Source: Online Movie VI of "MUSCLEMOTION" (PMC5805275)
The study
The authors describe an ImageJ-based tool that measures movement from high-speed videos by comparing pixel intensities between each frame and a reference frame. They test it on several kinds of heart muscle preparation, from single cells to whole hearts, and compare it with the method normally used for each.

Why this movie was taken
It is the example of an isolated adult cardiomyocyte, from a New Zealand white male rabbit. It is a single-panel, greyscale bright-field view of one cell, with no fluorescent marker. The repetitive pattern in these cells comes from the sarcomeres. In this comparison the cells were stimulated at 1 Hz; no drug is mentioned for this movie, but its exact conditions are not given. The movie has no caption; it was identified from the text and the frames. Frame rate, playback speed and scale are not stated, and no clock or scale bar is visible in the supplied frames.

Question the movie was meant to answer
How does a single adult cardiomyocyte move over time, which parts of it move, and can this movement be measured from the video?

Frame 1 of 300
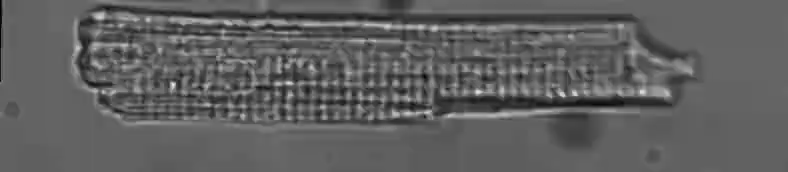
This is a single adult rabbit heart muscle cell, probably ventricular given its long rod shape, freed from the neighbours it once pulled against. Its interior is packed with myofibrils running lengthwise, each a chain of sarcomeres. Because neighbouring myofibrils are held in register, their alternating protein bands show up without any label as the fine cross-striations along most of the cell. The blunt, stepped ends, one with a tapering projection, are probably where intercalated discs once joined it to other cells.

In such cells, a stimulus normally triggers an action potential, calcium enters through L-type channels, and this makes the sarcoplasmic reticulum release much more. Calcium binding to troponin lets myosin pull on actin, so every sarcomere shortens almost together. Pumping calcium back into the reticulum and exporting it by sodium-calcium exchange then allows relengthening. Small shortenings add up in series, so the ends should travel furthest unless one is stuck to the dish. Pacing at 1 Hz tests how this movement is distributed and repeated.

The cell looks intact: it is elongated, with fairly straight flanks, regular striations and no blebs or local contraction band. One frame cannot show whether it is resting or part-way through a twitch, because an even shortening of a few percent leaves no mark on a single image. Its length here is therefore not yet a baseline.

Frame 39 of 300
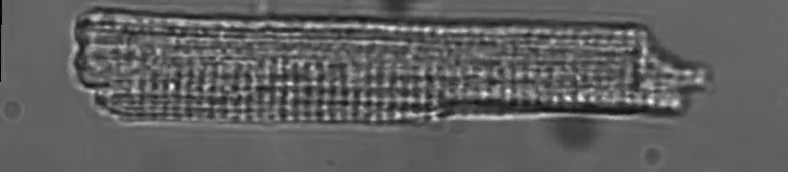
The cell finishes a twitch and then settles into diastole in two stages. Frame 1 already caught it about 2% short and still shortening. The tapered end draws inward until the cell is about 4.5% shorter than at rest at frame 7, then springs out past its starting position, and by frame 14 only about 0.4% of shortening is left.

The tapered end travels furthest and swings sideways, while the blunt end moves about a fifth as far. The striations close up in both halves of the cell, so sarcomeres shorten along its whole length and the small changes add up toward the freer end; adhesion probably holds the rest back. The swing, which starts back while the cell is still shortening slightly, suggests uneven pull or drag across the cell's width.

The quick return fits calcium being pumped back into the reticulum, cross-bridges detaching, and compressed titin pushing the sarcomeres apart. The cell then shortens again by about 0.2% to around frame 23 and slowly lengthens by roughly 0.4% up to frame 39. This slow tail could be viscoelastic settling after the recoil or a few remaining cross-bridges. No spontaneous wave appears, and the late, long length is the better baseline.

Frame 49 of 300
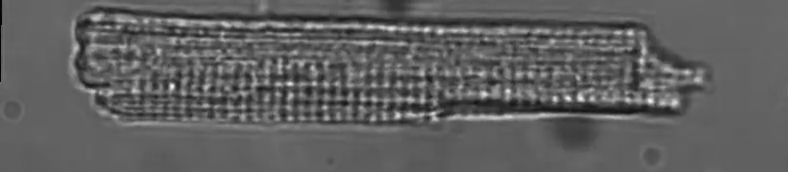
The cell completes its slow settling and, at the last frame, begins the next beat. Up to frame 48 its free, tapered end creeps outward by less than 0.1% of cell length and the striations stay regular, with no travelling band of shortened sarcomeres. This steadiness suggests that cytosolic calcium is low enough for troponin-tropomyosin to keep most myosin off actin, while passive elements such as titin set the length. It also argues against large spontaneous calcium release, which in overloaded cardiomyocytes often appears as a contraction wave between beats, though calcium itself is not visible here.

At frame 49 both ends move inward together, shortening the cell by about a quarter of a percent. That is small but several times the variation over the preceding frames, so it is probably the onset of a new twitch. The frames just before it give the longest and steadiest length so far, the kind of reference against which shortening can be measured.

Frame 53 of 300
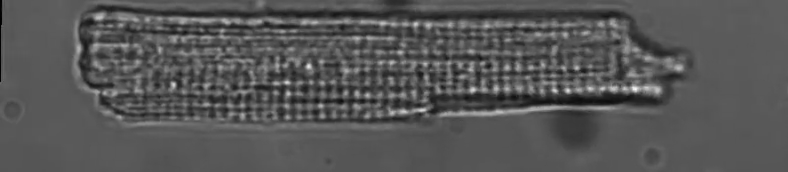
The cell is in the rising phase of a new twitch: its sarcomeres shorten together, and by frame 53 it is about 3.5% shorter than in diastole, still about 1% short of the previous beat's peak. The tapered end moves inward in similar steps through frame 52, then in a smaller one, so shortening is slowing but its peak is not yet established.

This rise fits an action potential triggering synchronized calcium release through ryanodine receptors, with troponin freeing actin for myosin. No contraction band travels along the cell, which argues against a slow spontaneous calcium wave.

The blunt end moves inward over the same frames, without a delay, and about a fifth to a quarter as far. It is therefore restrained but not fixed, and whatever holds the cell yields as soon as force appears instead of breaking free late. The tapered end swings sideways again, about two-thirds as far as it moves inward, suggesting that the same uneven pull or drag recurs each beat.

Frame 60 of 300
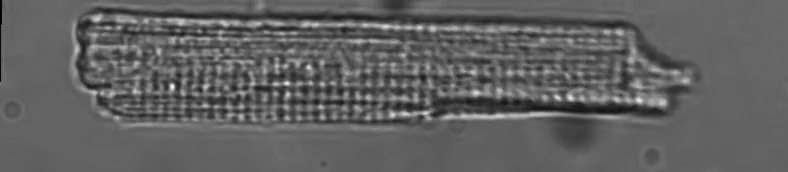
The cell passes its contraction peak and turns into relaxation. Its free, tapered end creeps inward in shrinking steps, hardly moves between frames 56 and 57, then travels outward slowly at first and at a steady fast rate by frames 59 and 60. The cell is shortest around frame 56, about 4.3% below diastolic length, slightly less than in the previous beat. By frame 60 about half the shortening is undone, and the blunt end also slides back outward, as expected if it is restrained but not fixed.

The slow turnaround probably marks a near balance between attached cross-bridges and restoring forces. As SERCA and, to a lesser extent in rabbit, sodium-calcium exchange lower calcium, bridges detach without being replaced and compressed titin drives recoil.

The sideways swing is greatest at frames 54 to 55 and starts back by frame 56, before any lengthening, perhaps because force falls unevenly across the cell. The striations fade toward the tapered end by frame 60, probably from tilt, focus or motion rather than sarcomere disarray.

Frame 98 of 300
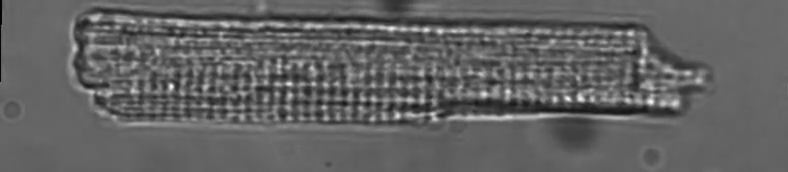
The cell completes relaxation and returns slowly to its full diastolic length. The free, tapered end makes almost all of its remaining fast outward travel by frame 66, and the blunt end slides back too, leaving about 0.3% of shortening. The cell then shortens again to about 0.5% by around frame 72 and lengthens gradually, reaching its full resting length only by about frame 95.

The fast recoil suggests that calcium removal has largely switched off the thin filaments and that titin's restoring force fades as sarcomeres near slack length. The same small dip and slow recovery followed the first twitch, and the striation spacing shows it too, so it belongs to the sarcomeres and is not a drift of the whole cell. It could come from residual cross-bridges or from viscoelastic settling. Calcium may still be falling, and the reticulum and release channels recovering, in this phase.

Striations near the tapered end sharpen again by frame 66, which argues against sarcomere disarray as the cause of their fading. No travelling wave appears. If the roughly 50-frame spacing between beats is regular, the next twitch is due about now.

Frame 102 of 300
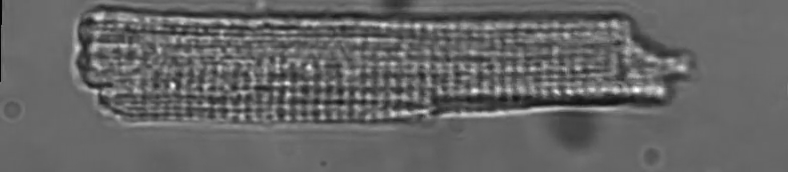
The cell begins its next twitch right on schedule: the first inward movement appears about 50 frames after the previous onset, so the beat follows a regular external rhythm. The free, tapered end barely moves by frame 99, then accelerates, taking its largest step at frame 101 and a slightly smaller one at frame 102. By then the cell has shortened by about 3%, still short of the previous peak. The striations close up by a similar amount in both halves and from the same frame, so no part of the cell leads as a wave would.

The accelerating start probably reflects calcium rising after synchronized ryanodine receptor release, with cross-bridge recruitment growing cooperatively along thin filaments. The slowing may mark growing internal load and viscous drag before the peak. If 50 frames equal one paced second, the rise matches typical adult cardiomyocyte kinetics.

The blunt end again slides inward far less, and the free end swings sideways about three-quarters as far as it moves inward, supporting a recurring restraint. Striations near the free end now sharpen during movement, so tilt or focus, rather than motion alone, probably governs their visibility.

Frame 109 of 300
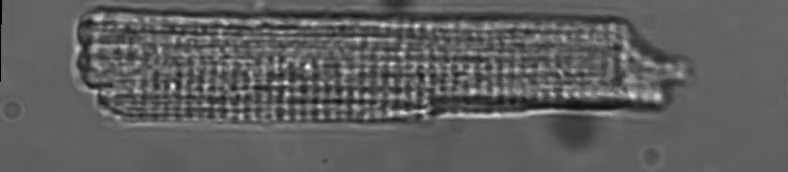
The cell completes its contraction and turns into relaxation, almost exactly 50 frames after the previous turnaround. Its free, tapered end creeps inward to frame 106, adding about 1.6% to the earlier 3% shortening, and has barely moved by frame 107. It then travels outward, slightly at frame 108 and faster at frame 109, when about 3.5% of shortening remains. The timing repeats closely, and the peak of about 4.7% is a little above the 4.3% of the beat before, so calcium release and removal are probably similar but need not be identical.

At frame 109 the cell is about as short as at frame 103, yet its free end has swung back about halfway, so it does not retrace its path. Probably force decays unevenly across the cell's width, although asymmetric adhesion or drag could do the same. Myosin detachment as SERCA lowers calcium, with recoil from compressed titin, would explain the accelerating return.

Striations near the free end blur again at this phase, fitting tilt, focus or motion changes rather than lasting sarcomere damage.

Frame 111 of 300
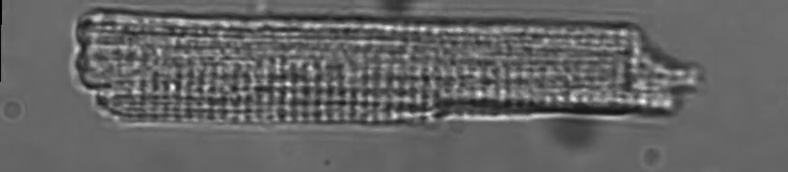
The cell is in the fast phase of relaxation, and its lengthening has stopped accelerating. The free, tapered end moves outward in two nearly equal steps through frame 111, undoing just over half of the 3.5% shortening left at frame 109. A steady rate probably means that cross-bridges are still detaching as SERCA lowers calcium, while recoil from compressed titin is balanced by viscous drag and the remaining bridges.

The movement is graded along the cell: the interior near the blunt end hardly shifts, the region beyond mid-cell moves outward, and the free end moves furthest. This supports my earlier inference that sarcomeres relengthen along much of the cell, adding their small changes in series from a restrained region. The blunt end itself slides outward only slightly.

The sideways swing is undone by frame 111, while about 1.6% of shortening still remains, so bending settles before length. Uneven force probably evens out first, though asymmetric adhesion remains possible.

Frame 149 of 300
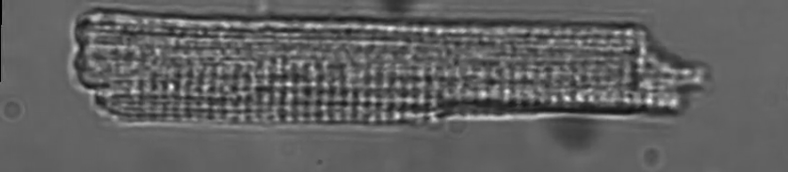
The cell finishes relaxing, settles slowly through diastole and reaches the start of the next beat. Its free, tapered end makes its last fast outward move, a little over 1% of cell length, by about frame 115. The cell then shortens again slightly, to about 0.5% below its full length near frame 123, and lengthens gradually until about frame 145. Active force has therefore probably fallen to a low level as calcium removal turns off the thin filaments, but full mechanical recovery takes most of the cycle. The same small dip and slow recovery has followed each twitch so far, at the same phase. Remaining cross-bridges or viscoelastic settling could cause it; calcium cannot be seen.

The final fast lengthening runs almost straight along the cell, with hardly any sideways movement left after frame 111. This supports bending settling before length, but does not separate uneven force from adhesion.

Striations stay regular and no spontaneous wave appears. At frame 149 the free end sits slightly inward and sideways. The shift is tiny, but it falls 50 frames after the previous onset, so it is probably the start of the next paced twitch.

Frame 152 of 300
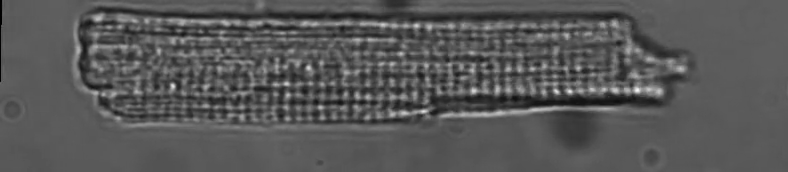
The cell is shortening in its next paced twitch, which confirms that the small shift at frame 149 was the onset. It is about 3% shorter by frame 152, much as at frame 102, supporting similar contractile activation from beat to beat. The free, tapered end moves inward in nearly equal steps, while its sideways swing takes its largest step at frame 151 and a smaller one at frame 152. Cross-bridge force is therefore probably still building while bending slows first, perhaps because pull evens out across the cell or drag increases.

Both ends converge on a region roughly a quarter of the way from the blunt end, where the interior hardly moves. This refines my earlier picture: the main restraint may lie under the cell body rather than at the blunt end. The striations in this blunt half, the still region included, close up by about 3%, so its sarcomeres shorten like the rest; they simply have nowhere to travel. The longer side adds up more travel, and no travelling contraction band is visible.

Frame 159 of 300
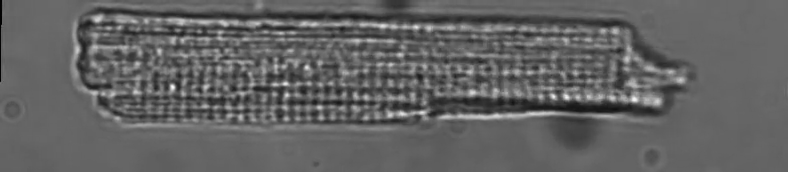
The cell reaches its contraction peak and turns into relaxation. Its free, tapered end moves inward in shrinking steps to frame 156, adding about 1.4% shortening to reach 4.4%, then lengthens barely at frame 157, slightly at 158 and faster at 159. The turnaround again comes about 50 frames after the last one, so the paced activation and its decline remain regular.

The free end's sideways swing stalls at frames 153 to 154 and is reversing by frames 155 to 156, while the cell is still shortening a little. By frame 159 the cell is back to its frame-152 length, yet its end has swung much further back. This weakens drag alone as the cause, because drag resists motion but cannot reverse it. Probably force falls earlier on one side of the cell, or an elastic attachment or bent cell body recoils.

The slow peak and accelerating return fit cross-bridge detachment overtaking attachment as SERCA lowers calcium, with compressed titin helping recoil. Striations near the free end stay crisp through the peak and fade at frame 159, as in earlier relaxations, fitting recurrent tilt or focus change.

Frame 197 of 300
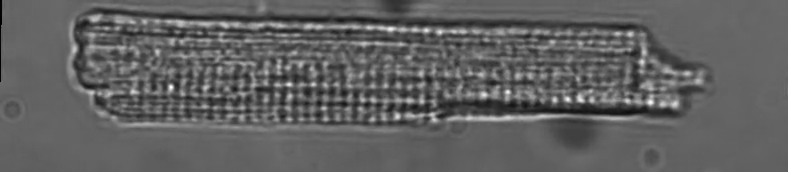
The cell completes its relaxation and returns to diastole, where it stays until just before the next expected twitch. The free, tapered end makes nearly all of its remaining fast outward travel by frame 165 and the blunt end slides out less, undoing nearly 3% shortening with little sideways movement. Active force has therefore probably dropped low, as calcium removal lets troponin-tropomyosin block actin again and titin's recoil fades near slack length.

The cell then shortens again by about 0.15%, to 0.5% below full length around frames 170 to 175, and lengthens slowly until about frame 192. Both ends creep outward, in opposite directions, so this is true lengthening and not a drift of the whole cell. It has followed every twitch so far, and the striation spacing shows it as well. Residual cross-bridges or viscoelastic creep are the likely causes.

Striations near the free end sharpen again by frame 165, and no contraction wave appears. With no onset visible by frame 197, the beat is not early; a 50-frame rhythm predicts it around frame 199.

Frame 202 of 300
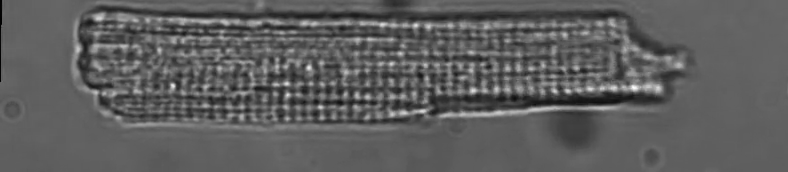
The cell starts the predicted twitch on time: it is still at rest at frame 198, moves slightly inward at frame 199, and is about 3.5% shorter by frame 202. Onsets near frames 49, 99, 149 and 199 mean that each stimulus probably captures the cell. Early shortening is somewhat ahead of the 3% reached at the same phase of the two beats before; a slightly earlier onset within the frame interval explains part of that, and the rest may mean a stronger beat.

The free, tapered end takes its largest step at frame 201 and a slightly smaller one at frame 202, while its sideways swing slows more sharply. This again fits cooperative cross-bridge recruitment after synchronized calcium release, with bending nearing its limit before shortening does. If shared evenly, 3.5% is only about 0.06 µm per sarcomere, assuming a resting length near 1.8 µm, the slack length measured in mouse heart cells (PMC7203132).

The bend lies mainly beyond mid-cell, where the flank tilts while the blunt half keeps its line, supporting restraint under the cell body. Striations there sharpen during movement, fitting a recurrent tilt or focus change.

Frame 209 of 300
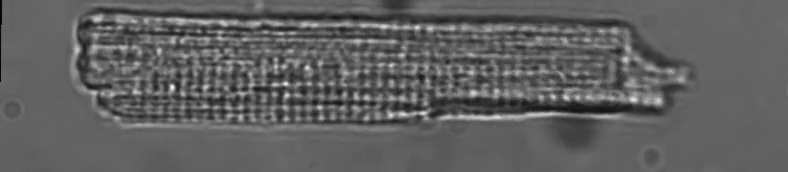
The cell passes its contraction peak and begins relaxing, again about 50 frames after the last turnaround. Its free, tapered end moves inward in shrinking steps to frame 206, bringing shortening to about 5%, eases slightly at frame 207, then lengthens faster and has passed its frame-202 length by frame 209. Probably calcium removal lets cross-bridge detachment overtake attachment, with titin recoil helping.

This is the strongest beat so far, and its sideways swing is about 30% larger than in the previous beat. Across the five beats the swing has run larger, smaller, larger, smaller, larger. Shortening along the stepped flank does not follow this pattern, so what alternates is mainly the bending. It could be a weak, local form of mechanical alternans, the strong-weak alternation seen when calcium cycling does not fully recover between beats, or an alternating tilt, or chance.

The swing peaks around frames 203 to 204 and starts back by frame 205, while the cell is still shortening a little. Bending can thus reverse before length does, through uneven relaxation across the cell's width or elastic recoil. As the swing speeds up by frame 209, cross-striations near the free end fade into lengthwise streaks, suggesting that this end also tilts or rolls through focus.

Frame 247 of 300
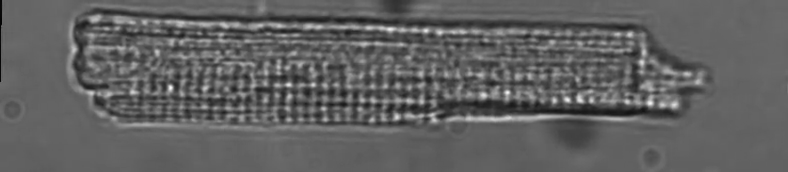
The cell completes relaxation and rests in diastole until just before the next expected twitch. Its free, tapered end makes most of its remaining fast outward travel by frame 215, with little sideways movement, and the blunt end slides out slightly. Calcium removal has therefore probably left few force-producing cross-bridges, while titin recoil fades near slack length. Striations near the free end sharpen again by frame 215, as after earlier beats.

From about 0.3% below full length the cell shortens again to nearly 0.6% by frames 220 to 226, then lengthens gradually to within 0.1% by about frame 240. This dip and slow recovery has the same size and timing as in the earlier cycles and appears in the striation spacing along the whole cell. It is therefore a slow mechanical tail of the sarcomeres, from residual cross-bridges or viscoelastic creep, rather than drift or an image artefact. It is no larger after this strongest beat.

No contraction wave appears, and by frame 247 no early beat has begun; the rhythm predicts onset near frame 249.

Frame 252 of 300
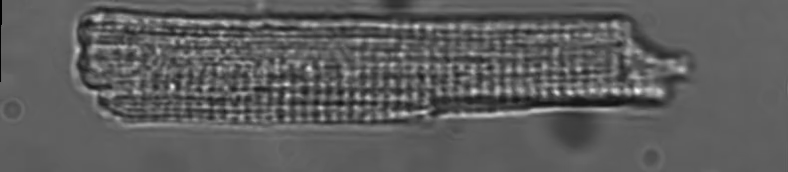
The cell begins its next paced twitch on time. It stays at diastolic length through frame 248, moves slightly inward at frame 249, and is nearly 3% shorter by frame 252, compared with 3.5% at the same phase of the previous beat. This is the fifth onset in step with the 50-frame rhythm, so each stimulus probably still captures the cell. The slow outward creep before this beat left no obvious effect on its start.

The free, tapered end takes two nearly equal large steps at frames 250 and 251, then a smaller one, while the blunt end slides inward much less. Cross-bridges are probably recruited quickly once calcium reaches troponin, before internal load and drag slow shortening. The distal half swings sideways about three-quarters as far as its end moves inward, and its striations sharpen by frame 251, so bending and tilt or focus change accompany sarcomere shortening. Intensity differences from a resting frame would therefore time the onset well but would not measure pure shortening: once the striations have moved by about one sarcomere, further movement adds little difference.

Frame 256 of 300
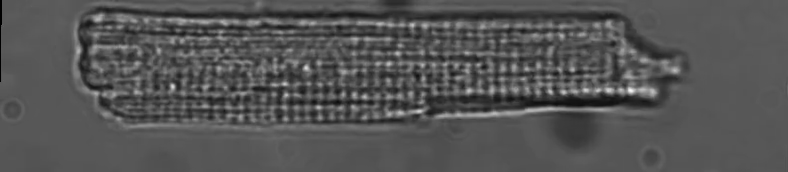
The cell reaches the top of its twitch: shortening slows to a near standstill, with no lengthening yet. Its free, tapered end moves inward in steps that shrink each frame and stops by frame 256, adding just over 1% to the earlier 3%, while the blunt end moves only a little. The timing matches earlier beats, but at about 4.0% this is the weakest peak, roughly a fifth below the previous one, and its sideways swing is small again. The larger-smaller alternation of the swing thus continues for a sixth beat. Beat-to-beat calcium release may vary, but an alternating tilt or chance is still possible in so few beats.

The slowdown probably means that cross-bridge pull is coming into balance with compressed titin and internal drag. Calcium has likely already peaked and begun to fall, because shortening lags it in such cells.

The sideways swing peaks first. It levels off around frames 253 to 255 and starts back by frame 256, as inward travel ends. Length cannot show when force begins to decline, so uneven relaxation and elastic recoil both remain possible. Striations near the free end stay readable, so their fading belongs to a later phase.

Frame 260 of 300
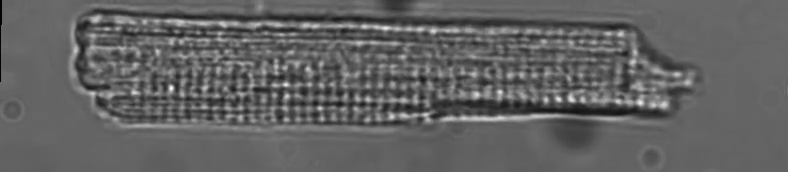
The cell leaves its contraction peak and enters fast relaxation, on the same schedule as earlier beats. Its free, tapered end makes no clear outward move until frame 258, then lengthens in growing steps through frame 260, while the blunt end slides outward much less. About half of the shortening is undone by then, much as at frame 60, so recovery also seems stable from beat to beat. Cross-bridge detachment probably now outpaces attachment as SERCA lowers calcium, and compressed titin adds recoil.

The sideways swing is already returning at frame 257, before clear lengthening. Its largest step comes at frame 259 and a smaller one at frame 260, while lengthening still accelerates. Bending thus leads length both in starting back and in slowing, which fits uneven relaxation across the cell or elastic recoil.

Cross-striations near the free end give way partly to lengthwise streaks at frames 259 and 260. This supports placing their fading in relaxation, probably through tilt, roll or focus change rather than sarcomere disorder.

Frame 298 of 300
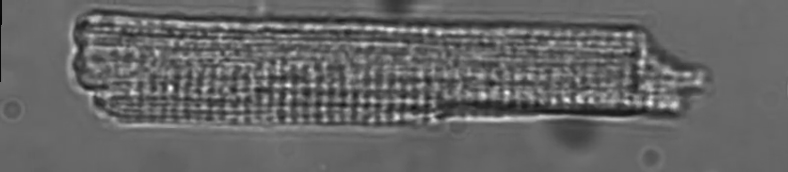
The cell finishes relaxing and returns to diastole, where it stays through frame 298. Its free, tapered end covers just over 1% of cell length by frame 266 with little sideways movement, while the blunt end slides out only slightly. Most force-producing cross-bridges have therefore probably detached as calcium falls, with titin recoil fading near slack length. Structures in the free end sharpen again by frame 266, as expected if motion, tilt or focus blurred them.

From about 0.3% below full length the cell shortens again to nearly 0.5% around frame 272, then lengthens slowly over the next 20 frames or so. Every cycle in the movie has shown this dip and slow recovery at the same phase, after strong and weak beats alike. It probably reflects residual cross-bridges or viscoelastic settling after the recoil; which of them, the movie cannot show.

The cell shows no contraction wave or early beat, and the rhythm predicts onset near frame 299. Its return to the same length after each twitch suggests that calcium handling keeps pace with stimulation, though calcium itself is unseen.

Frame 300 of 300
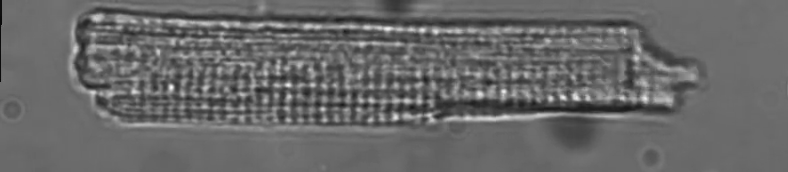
The cell starts its next paced twitch as predicted, the sixth onset in a row on the 50-frame rhythm, so stimulus capture has stayed regular to the end. Its free, tapered end moves slightly inward at frame 299 and about twice as far again by frame 300, for a total shortening of about 1.2%, much as at the same phase of earlier beats. The acceleration fits cooperative cross-bridge recruitment as calcium, probably released nearly synchronously, reaches troponin. The beat's peak lies beyond the movie, so its strength cannot be compared.

The blunt end has also started inward, about a third as far as the free end, so both sides of the restrained region begin to shorten together. The free end swings sideways about three-quarters as far as it travels inward. Bending therefore begins with shortening, before force has built far, which favours asymmetric pull or restraint from the outset. A motion trace would time this onset well, but its amplitude would mix shortening with bending.

Fine striations near the free end smear at frame 300, probably through motion or compression rather than sarcomere disarray.

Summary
This adult rabbit cardiomyocyte shortens when its in-register sarcomeres contract together, and it returns to the same length between beats. The movie opens during a twitch that peaks at frame 7. Further twitches begin near frames 49, 99, 149, 199, 249 and 299, and the last is cut off. The five complete ones peak about 7 frames after onset at 4.0 to 5.0% shortening. They regain most length within about 15 frames, shorten again by about 0.2%, and lengthen slowly until the next onset. If 50 frames equal one paced second, the peak comes at about 0.14 s.

From other work, an action potential triggers calcium release from the reticulum, calcium frees actin for myosin, and SERCA and sodium-calcium exchange then lower calcium (PMC7316341), while titin aids recoil. None of these molecules is visible here. The regular onsets, repeated return to full length and absence of contraction waves suggest that each stimulus captures the cell and that its calcium handling keeps pace. The beats are similar but not identical.

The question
The movie answers this partly. The movement is a regular twitch with a slow turnaround and a long diastole: compare rest (frames 98 and 247) with shortening (frame 152). The free, tapered end travels furthest and the blunt end about a fifth as far. A region about a quarter of the way from the blunt end hardly moves (frames 149 to 152), probably because the cell is held there. Its sarcomeres shorten all the same: striation spacing falls by roughly 3 to 6% along the whole cell, starting in the same frames.

The movement is measurable: onset, peak and recovery can be timed by following both ends or the striation spacing. Amplitude is less secure with pixel differences. A simple difference from a resting frame follows the beats, but it tends to flatten before shortening peaks (frames 53 to 57), because striations that have moved by about a sarcomere add little more difference, and it also includes bending and focus change. The movie shows no MUSCLEMOTION trace, so it cannot validate the tool itself.

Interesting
First, the free end swings sideways every beat and starts back before clear lengthening (by frames 56, 155 and 205). Force may fall earlier on one side, or a bent body or attachment may recoil. The swing is also alternately larger and smaller over six beats (frames 7, 56, 106, 156, 206 and 256), by about 15 to 35%, while the stepped flank's shortening does not alternate. I am confident of the swing, less so of its cause, and six beats cannot exclude chance. In rabbit atrial cells calcium alternans becomes commoner as pacing quickens (PMC10813785), so faster pacing with calcium imaging, in attached and freely suspended cells, would test whether this is local alternans or changing tilt.

Second, after every fast relaxation the cell shortens again, to about 0.5% below full length roughly 25 frames after onset, and recovers over the next 20 frames or so (frames 23 to 39, 72 to 95 and 225 to 240). Striation spacing shows the same course along the cell, so drift is unlikely. Residual cross-bridges or viscoelastic settling could cause it. Recordings with and without a myosin inhibitor such as mavacamten would separate these.

Third, striations near the free end are crisper during contraction than at rest, fade toward lengthwise streaks during relaxation (frames 60, 111 and 210), and later recover, while those in the blunt half weaken during contraction. The opposite changes at the two ends suggest that the cell tilts about its held region. I am fairly sure the pattern recurs; motion blur or compression may contribute. Fast imaging at several focal planes would tell.

